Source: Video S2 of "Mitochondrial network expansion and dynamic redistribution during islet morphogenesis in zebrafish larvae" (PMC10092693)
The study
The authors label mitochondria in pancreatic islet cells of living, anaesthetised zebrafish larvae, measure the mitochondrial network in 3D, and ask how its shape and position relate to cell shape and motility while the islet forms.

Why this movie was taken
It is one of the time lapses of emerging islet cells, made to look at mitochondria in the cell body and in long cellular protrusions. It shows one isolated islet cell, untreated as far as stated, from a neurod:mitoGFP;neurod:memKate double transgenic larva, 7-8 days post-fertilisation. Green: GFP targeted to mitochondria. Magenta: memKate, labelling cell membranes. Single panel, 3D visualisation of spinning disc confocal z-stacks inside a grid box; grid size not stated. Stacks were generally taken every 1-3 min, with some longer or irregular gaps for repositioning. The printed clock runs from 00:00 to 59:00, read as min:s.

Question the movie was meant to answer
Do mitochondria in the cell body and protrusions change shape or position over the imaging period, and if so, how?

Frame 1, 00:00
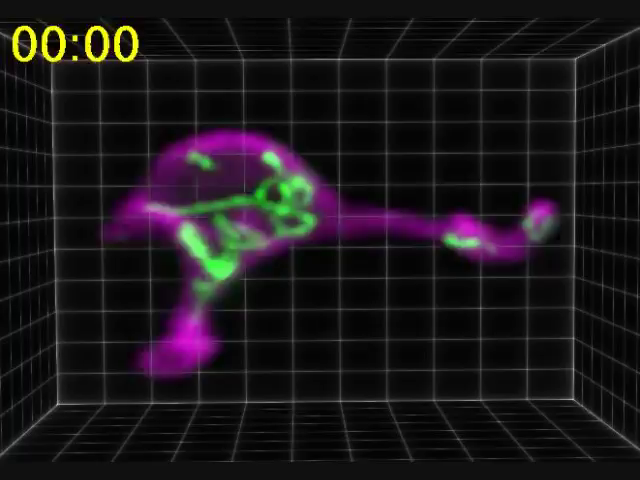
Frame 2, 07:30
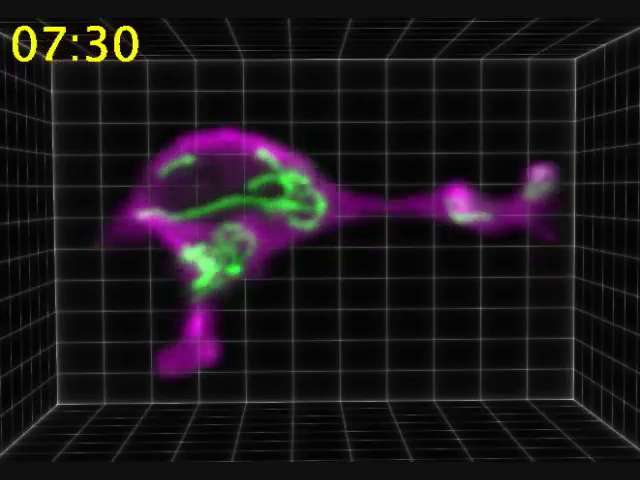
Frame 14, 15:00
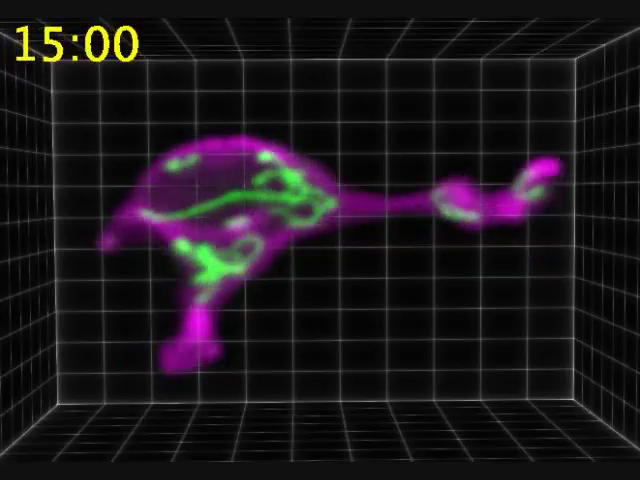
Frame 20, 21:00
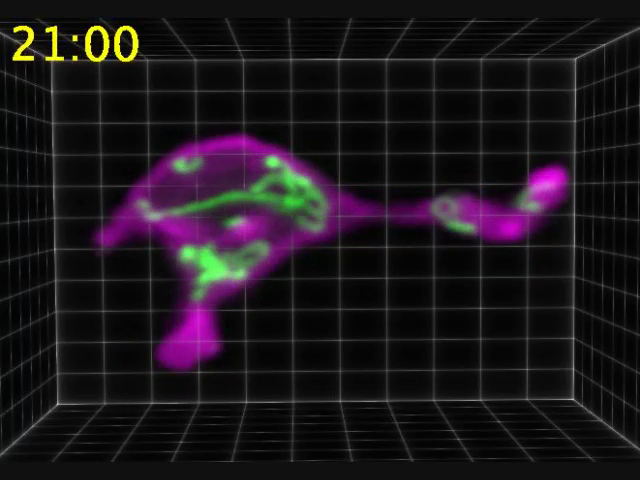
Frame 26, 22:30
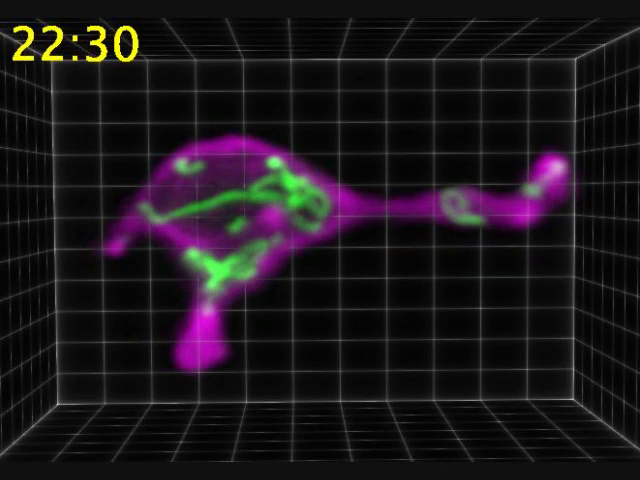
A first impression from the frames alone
The foot receives no visible new mitochondria for an hour, although the thickest part of the cell's network lies at its door. Seen: a bright mitochondrial cluster stays at the neck's entrance throughout. A faint mitochondrion enters the neck (00:00, 09:30, 22:30-30:00) and repeatedly withdraws. The foot keeps only a dim speck, even when the neck is wide (21:00, 52:00). The long, thinner process does hold mitochondria far out. Width alone therefore does not explain exclusion. Inference: the neck could lack outward-running microtubules, carry an actin or septin barrier, or have local calcium that stops transport, so the two processes may be different kinds of structure.

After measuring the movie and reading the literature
One cell foot stays nearly free of mitochondria
In one young zebrafish islet cell watched for an hour, a short foot stayed almost empty of mitochondria although a dense cluster sat at its entrance, while a longer, thinner arm of the same cell held mitochondria almost to its tip; why is not known.

No test of cause was possible here, and the claim rests on one measured cell. In that cell the observation is sound. A short foot hangs from the body by a neck, beside the densest mitochondrial cluster. In 21 of 21 distinct stacks the lower foot shows no more than one dim speck (at most 32 grey levels above grid), while 27-37% of the distal long arm is above 40. The speck does not brighten relative to the arm, and a mitochondrion with only 6-9% of the distal-tip peak would have been seen.

The cluster at the door is active. Its tip advances clearly in three stacks (0:00, 09:30, 22:30) and slightly at 30:00, and falls back each time; in all 11 stacks after the 14 min gap it stays back. One correction to the first reader: at 0:00 and 09:30 it touches the top of the bulb, so the foot is not strictly closed. The neck is no narrower than the arm's shaft, as far as projected widths allow, and advances do not follow the widest necks. Width alone is therefore a poor explanation, as the reader said.

Why the foot stays empty is untested. A local lack of microtubule tracks is a fair guess; ordinary immobility plus chance is as likely, since mitochondria hold position in half of the paper's long protrusions. My own idea of a membrane-packed foot met a contrary result: in the first four stacks the foot is no brighter in memKate than the mitochondria-filled arm, and becomes brighter only later.

Repetition is weak. By eye, the S1/Fig. 5A cell and the Fig. S7A cell also carry a bright lobe poor in mitochondria opposite a filled arm. But the S1 count did not separate them, the brightest S1 cluster is not at the lobe, and the cell in Fig. S6B has mitochondria in both processes. So no rule for islet cells follows.

The paper prints this cell in Fig. S7B without marking the foot. It reports stable mitochondria in 6 of 12 long protrusions, a connection that became devoid of them, and an open question about entry. Mitochondrion-free protrusions are thus known; what remains new is the contrast within one cell and the probing at its neck. It is a modest but real lead: the authors could count mitochondria per process in their existing stacks, then add microtubule and F-actin labels.

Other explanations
1. Ordinary low mobility and chance, no barrier (about 40%, not separable from the best guess). For: one foot, one hour; the paper finds stable mitochondria in 6 of 12 long protrusions; no delivery into the long arm is evident either. Against: repeated advance and retreat.
2. Young foot, not yet supplied (about 10%). For: it changes shape and lengthens. Against: present in 21 of 21 stacks. Its age before the movie is unknown.
3. Neighbouring cell fragment or debris (about 5%). Against: continuous with the neck, and the tongue runs into it.
4. Display or depth artefact (about 5%): clipping, bleach correction, unsharp mask. Against: the speck is resolved, floor 6-9%. Mitochondria with very low GFP are not excluded.
5. Neck width as a sieve: not supported; the tongue advanced at 30-40 px and stayed back at 38-40 px, within the limits of projected widths.

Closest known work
Nearest, PMC10092693 (source, opened): the same cell; protrusions with stable mitochondria and one devoid of them. Left as new: the contrast between two processes of one cell, and the advance and retreat at the neck.
PMC7546031 (passages opened): same lab, actin-rich islet cell protrusions and duct contact; no mitochondrial result in those passages.
PMC5818004 (passages opened): dynamic islet cell protrusions; likewise.
PMC6874589 (passages opened): Drosophila stem-cell protrusions filled with mitochondria, placed by microtubules; opposite outcome.
PMC7265309 (passages opened): microtubules differ between protrusions of one dendritic cell; no mitochondria there.
PMC7753203 (abstract only): loss of Miro1 empties the whole periphery; cell-wide, genetic.

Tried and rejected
First neck/foot mask followed a grid line and failed before 49:30; discarded and redone.
S1 green-pixel count failed to separate lobe from arm; this counts against a claim of repetition.
Membrane density as the cause: foot brighter than the long process only after about 21:00, so not supported for the early stacks.
Network massed at the door as a general feature: not true of S1, whose brightest cluster is elsewhere.
Bleed-through as the speck: unlikely, since memKate at the speck is 0.72-1.39 of the foot median outside 09:30; but the green-magenta correlation inside the foot rises to 0.25-0.40 in four late stacks (52:00-56:30), so a little bleed-through into the foot haze is possible.
Late gain of the speck: raw peak rises from 17-24 to 25-32, but so does the long process; ratio unchanged.
Not run: raw z-stack analysis (not available), a count over all cells (only a few cells shown), and a process-by-process count in S7A (figure only).
Searches found no report of this contrast in one islet cell; open-access titles and abstracts only.

